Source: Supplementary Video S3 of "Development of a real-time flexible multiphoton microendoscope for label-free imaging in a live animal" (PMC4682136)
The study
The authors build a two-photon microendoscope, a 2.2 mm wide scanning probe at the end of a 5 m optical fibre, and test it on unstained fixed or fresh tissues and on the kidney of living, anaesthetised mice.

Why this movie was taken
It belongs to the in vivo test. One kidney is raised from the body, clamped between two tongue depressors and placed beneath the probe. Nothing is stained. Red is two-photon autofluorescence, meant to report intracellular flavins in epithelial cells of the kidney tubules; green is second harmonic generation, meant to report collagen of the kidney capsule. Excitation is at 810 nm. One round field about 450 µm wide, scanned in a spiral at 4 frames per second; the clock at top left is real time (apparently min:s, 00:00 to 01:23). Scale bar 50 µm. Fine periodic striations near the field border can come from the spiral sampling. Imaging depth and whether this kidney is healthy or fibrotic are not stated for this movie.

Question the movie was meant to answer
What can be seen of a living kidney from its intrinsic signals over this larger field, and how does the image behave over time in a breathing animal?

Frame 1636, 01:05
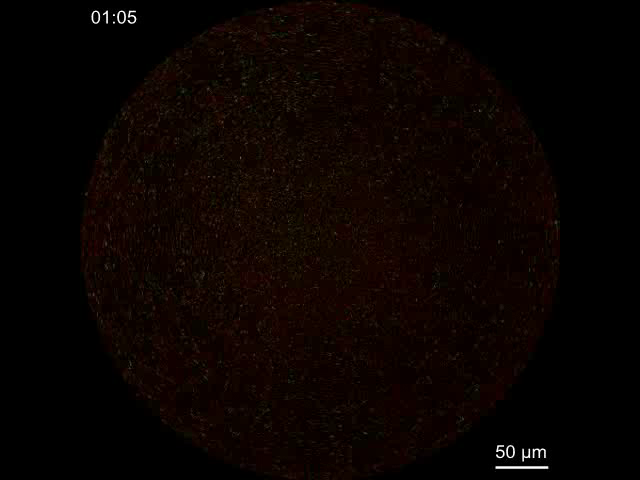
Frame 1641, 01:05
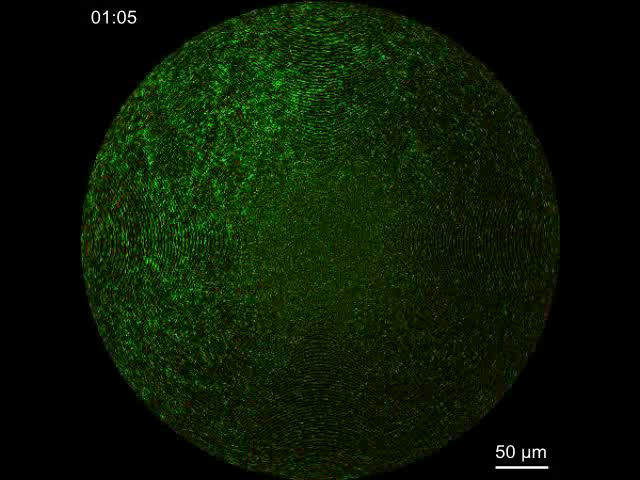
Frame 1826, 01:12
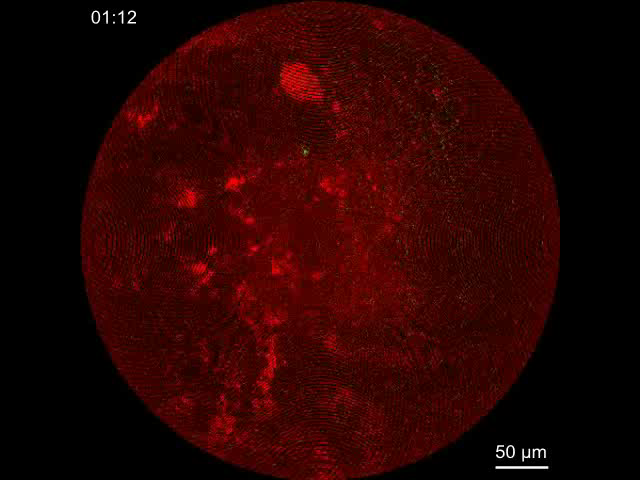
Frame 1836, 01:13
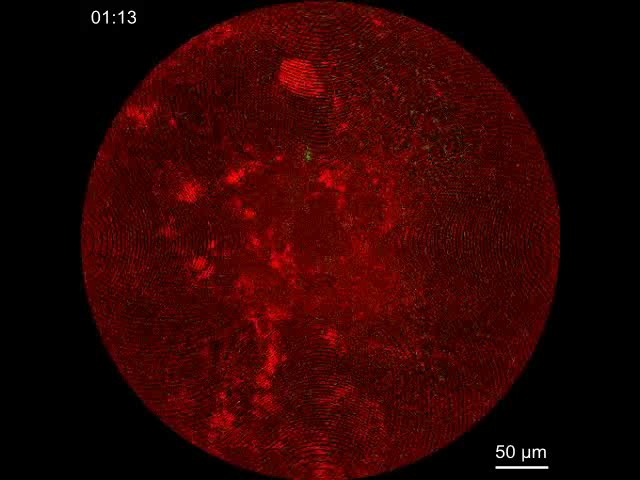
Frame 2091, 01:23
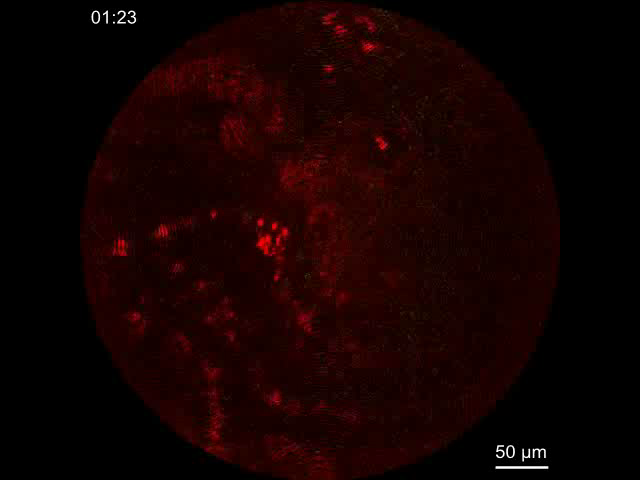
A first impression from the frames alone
Rosette of about ten large autofluorescent puncta around a dim interior. Seen: one cluster about 35 µm across resolves into roughly ten puncta of about 5 µm. They are arranged as a loose ring rather than a solid clump. The arrangement is recognisable at 01:16, 01:18, 01:21 and 01:23 despite slides of tens of micrometres, while neighbouring tubule walls are nearly invisible. Known: proximal tubule cells carry autofluorescent lysosomes, and a tubule is about this wide. Inference: this could be one tubule cut across, with one lysosome group per cell, so the puncta would outline cells whose flavin signal is too weak to see. A single pigment-laden macrophage would be an unusually large alternative. The background names only flavins, which do not explain such discrete bodies.

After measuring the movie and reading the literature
A cluster of glowing granules in mouse kidney
In an unstained living mouse kidney, one patch about the width of a tubule resolves into roughly eight to twelve bright granules that keep their pattern as the tissue slides, but it is an irregular clump rather than a ring, and the movie has no test that can say which cells or organelles the granules are.

The main geometric claim fails. The cluster is not a ring with a dim interior: its centre is brighter than its surround in 9 of 9 frames tested (ratio 1.17-1.87). The tests that could name it, namely spectrum or lifetime, staining and a controlled depth stack, do not exist for this movie.

What remains is a real, stable pattern at one site in one movie. A template finds it above the chance maximum of 0.78 in 38 of 40 different frames from 1873 on, though about ten of these are only 0.80-0.84. It travels about 140 µm with the tissue and is hardly saturated, so it is not a scan striation. It is visible by eye in frame 1, but below the chance score. It spans 30-38 by 34-41 µm and gives mostly 8-12 puncta per frame, 7 of them clear in the mean, each about 6-8 µm. Three separate spots lie above a confluent clump and a right-hand column, which continues as a narrow line in 5 of 5 frames. Gaps between puncta fall near background.

It has at least two neighbours of the same kind. One, in two consecutive frames, is weakly dim-centred (0.81-0.85); the other, in one frame, is not (2.01).

The paper calls all red signal flavins, but its red channel takes the visible light left after SHG is removed, so lipofuscin and NADH would appear there too. The tail, the beaded walls elsewhere in the movie, and a width near published tubule diameters of 28-35 µm favour granule groups in obliquely cut tubule epithelium, about 55%. In a single scan (2057/2061) the tail lies beside a chain of foci bounding a long profile; that these are two sides of one structure is inference. A cross-cut tubule with one granule group per cell is about 20%. Groups of interstitial phagocytes (25%) and oblique mitochondrial signal (15%) remain open. Cell type, organelle and cause are all untested.

The other kidney movie, S2, shows granular continuous walls and no isolated cluster. Its contrast is lower (2.6-2.9 against 3.9-7.8), but its peak density is higher, so the comparison does not settle anything. Fig. 5, Fig. 6 and the supplement show no such cluster and the text does not discuss puncta.

Lysosomal autofluorescence in intravital kidney imaging is already familiar (PMC8988037), and granules attributed to autolysosomes or lipofuscin are described in mutant mouse tubules (PMC3296570). What is left as new is only its likely appearance in a label-free endoscope movie. Interest is low.

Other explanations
(1) Interstitial macrophages or dendritic cells carrying pigment, several together: about 25%. For: foci form lines that could lie between tubules, background is dark, no lumen, UUO kidneys were part of the study. Against: 30-41 µm with a tail is large for one cell; nothing excludes several. (2) Ordinary mitochondrial flavin/NADH signal, punctate through oblique section, scattering and display contrast: about 15%. For: S2 walls are granular; frame brightness jumps. Against: gaps reach near background; bright-tail contrast is 3.9-7.8 in 13 S3 frames versus 2.6-2.9 in 7 S2 frames, weak because field and focus differ. (3) Striation, compression or noise: about 3%; the pattern travels about 140 µm with the tissue. (4) Crystals or vessel contents: about 2%; not specifically tested.

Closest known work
Nearest: PMC8988037 (opened in passages), intravital kidney two-photon review: proximal tubules recognised by autofluorescence, lysosomal autofluorescence corrected by thresholding, S1/S2 separable in mice. Same: organ, two-photon excitation, autofluorescent lysosomes. Left as new: only that a label-free fibre endoscope movie appears to show such puncta in clusters. PMC3296570 (opened in passages): autofluorescent granules in proximal tubules, suggested to be autolysosomes/lipofuscin seen by EM, in LRRK2-null mice; fixed tissue, mutant. PMC9522658 (opened in passages): mouse S1/S2 distinguished at 850 nm; segments, not puncta. PMC8050301 (opened in passages): proximal brighter than distal. PMC10526660 (opened in passages): tubule diameters, raised autofluorescence after UUO. PMC8093439: abstract only, macrophage NADH/FAD imaging in vivo. Brown et al. (unstained rat kidney endoscopy, cited by the source) was searched for and not found.

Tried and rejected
Ring test: failed for the main cluster in 9 of 9 frames and for one neighbour (ratio 2.01); the other neighbour is weakly dim-centred (0.81-0.85) in 2 of 2. Template null over frames 9-1859: maximum 0.78, so scores of 0.80-0.84 are not strong and the frame 1 identification (0.73) rests on the eye. Peak density went against S3 being more punctate: S2 2.2-6.6 versus S3 0.5-2.4 per 10^4 µm²; S2 is sampled finer and noisier, so it does not settle the matter, but it is not support. Depth continuation: not testable, depth and sideways motion are mixed; 2057 and 2061 are one scan (difference 0.47), so the tail-beside-chain view has n = 1. Second-cluster saturation and S2 frames beyond those sampled were not examined. Green (8-12 vs 3) and blue (17-27 vs 1) rise at puncta, as compression of bright red might give; the cause was not tested and no spectral claim is made.

